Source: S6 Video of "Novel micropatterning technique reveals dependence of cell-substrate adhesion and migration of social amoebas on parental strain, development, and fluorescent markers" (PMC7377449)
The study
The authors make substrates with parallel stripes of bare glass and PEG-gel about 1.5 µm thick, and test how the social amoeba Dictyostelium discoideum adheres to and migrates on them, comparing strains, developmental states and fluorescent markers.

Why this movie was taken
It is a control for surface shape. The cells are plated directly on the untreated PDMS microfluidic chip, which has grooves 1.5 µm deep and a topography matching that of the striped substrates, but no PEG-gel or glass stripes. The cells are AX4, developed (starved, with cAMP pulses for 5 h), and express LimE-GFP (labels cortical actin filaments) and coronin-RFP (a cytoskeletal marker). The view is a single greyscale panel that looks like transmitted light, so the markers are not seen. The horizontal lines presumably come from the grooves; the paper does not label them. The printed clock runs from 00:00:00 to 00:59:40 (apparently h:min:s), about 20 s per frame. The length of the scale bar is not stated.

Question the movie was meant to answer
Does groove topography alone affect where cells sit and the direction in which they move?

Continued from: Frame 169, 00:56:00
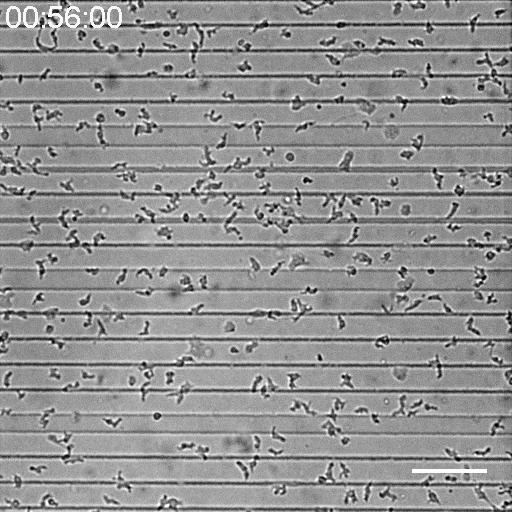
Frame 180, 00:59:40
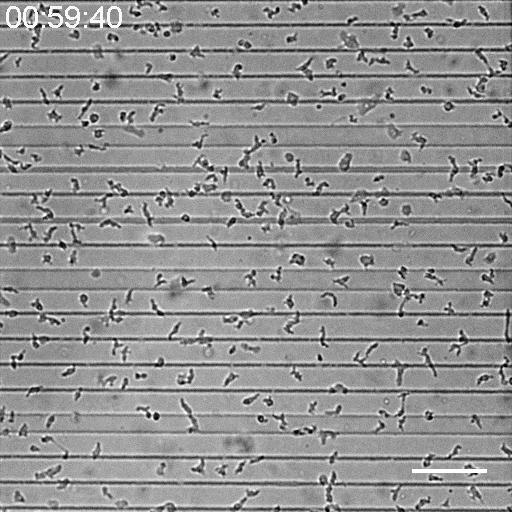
The amoebae end the hour with a new shared surge across the grooves. From about 56 min, cells in the lower field elongate and speed up toward the lower left; between 57:40 and 59:40, 76% of moving cells there go down and 79% left, with a net drift of nearly a third of a body length per minute. The middle field joins by about 58:00, while the upper field is still mixed. The start in the lower field and the direction repeat the responses of 6-12 and 41-48 min, so another relayed wave, probably of cAMP, seems to be entering; the paling seen after the last surge has not yet appeared.

Relief of one material therefore neither confines the cells nor sets this heading. Local edge effects persist: the very pale patch in the left half gathers onto the nearest edge and lengthens along it by about 58:40. Just below, a spread group on another edge is drawn into a long, slanted body crossing a step. Near the bottom centre, a short file crosses an edge from about 58:00 and persists to the end, lying roughly along the shared heading, which favours brief following or adhesion.

The ring-like cluster opens, the upper-left loop is lost, and a fine cross-band thread appears at lower left. No long stream has formed.

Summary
Starved, developed Dictyostelium crawl by extending actin-driven pseudopods while myosin II contracts the rear. On this grooved PDMS, cells repeatedly spread, rounded, joined and separated, and became more slender over the first 40 min. Links between bodies stretched, shortened and swung, probably because end cells pulled against one another; one was drawn out over about 10 min and two lasted 16 min or more. Several bodies lengthened along edges around 37:20, but most had left that posture by 42:00.

Three times the cells moved together across the grooves, toward the lower border: weakly at 6-12 min, strongly at 41-48 min, and again from about 56 min to the end. Each began in the lower field; the first two crossed the field in about 3 min, the third was still spreading when the movie ended. In the second, nearly every tracked moving cell joined, and cells then slowed and shortened into pale wedges, palest at 44:40 in the lower field and 47:00 at the top. Relayed cAMP waves probably explain this, though the signal was not seen. Weaker drifts, toward the upper border near 15-24 min and leftward near 48-54 min, came between. Local clusters came and went, and no long stream formed by 59:40.

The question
The movie answers it largely: relief alone neither sorts nor steers the cells. Cell centres are spread almost evenly over bands and lines (density within about 15% at all distances from a line), whereas in the companion glass/PEG-gel movie, with the same layout, cells sit almost entirely on the stripes. Bodies within 30° of the groove axis make up 32-43% over the hour (33% expected by chance), against 66% on the striped substrate. Steps along and across the grooves are equal (ratio 1.0), against 1.7 there. The strongest shared movements run across the grooves. A small local edge effect on body shape remains possible. Tracks were mostly short, merged cells were left out, and there is no flat PDMS for comparison.

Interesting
1. The first two surges swept up the field at about the same speed, two scale-bar lengths per minute, while cells moved the opposite way, toward the origin. I am confident in the movement and delay, fairly confident in cAMP relay. The surges start roughly 35 and then 15 min apart, longer than the 5-10 min usual for cAMP waves (PMC4938087), perhaps because the cells are sparse or early. Imaging a cAMP reporter, or blocking relay with adenylyl cyclase A mutants, would test it; controlled flow would test disturbance.

2. Links differed greatly in lifetime, and a rounded end regained projections between 27:40 and 30:20. This suggests changing grip and link strength; I am confident in the variation, unsure of the link's nature. Membrane and nuclear labels, with adhesion mutants, would separate cell-cell tethers from late cytokinesis.

3. Some bodies changed between compact, dark and broad, pale forms within about 40 s outside the shared response. This probably reflects reversible spreading; I am moderately sure, since focus stayed steady but cell height is not measured. Interference reflection microscopy with the existing LimE-GFP would measure contact area and cortical actin together.

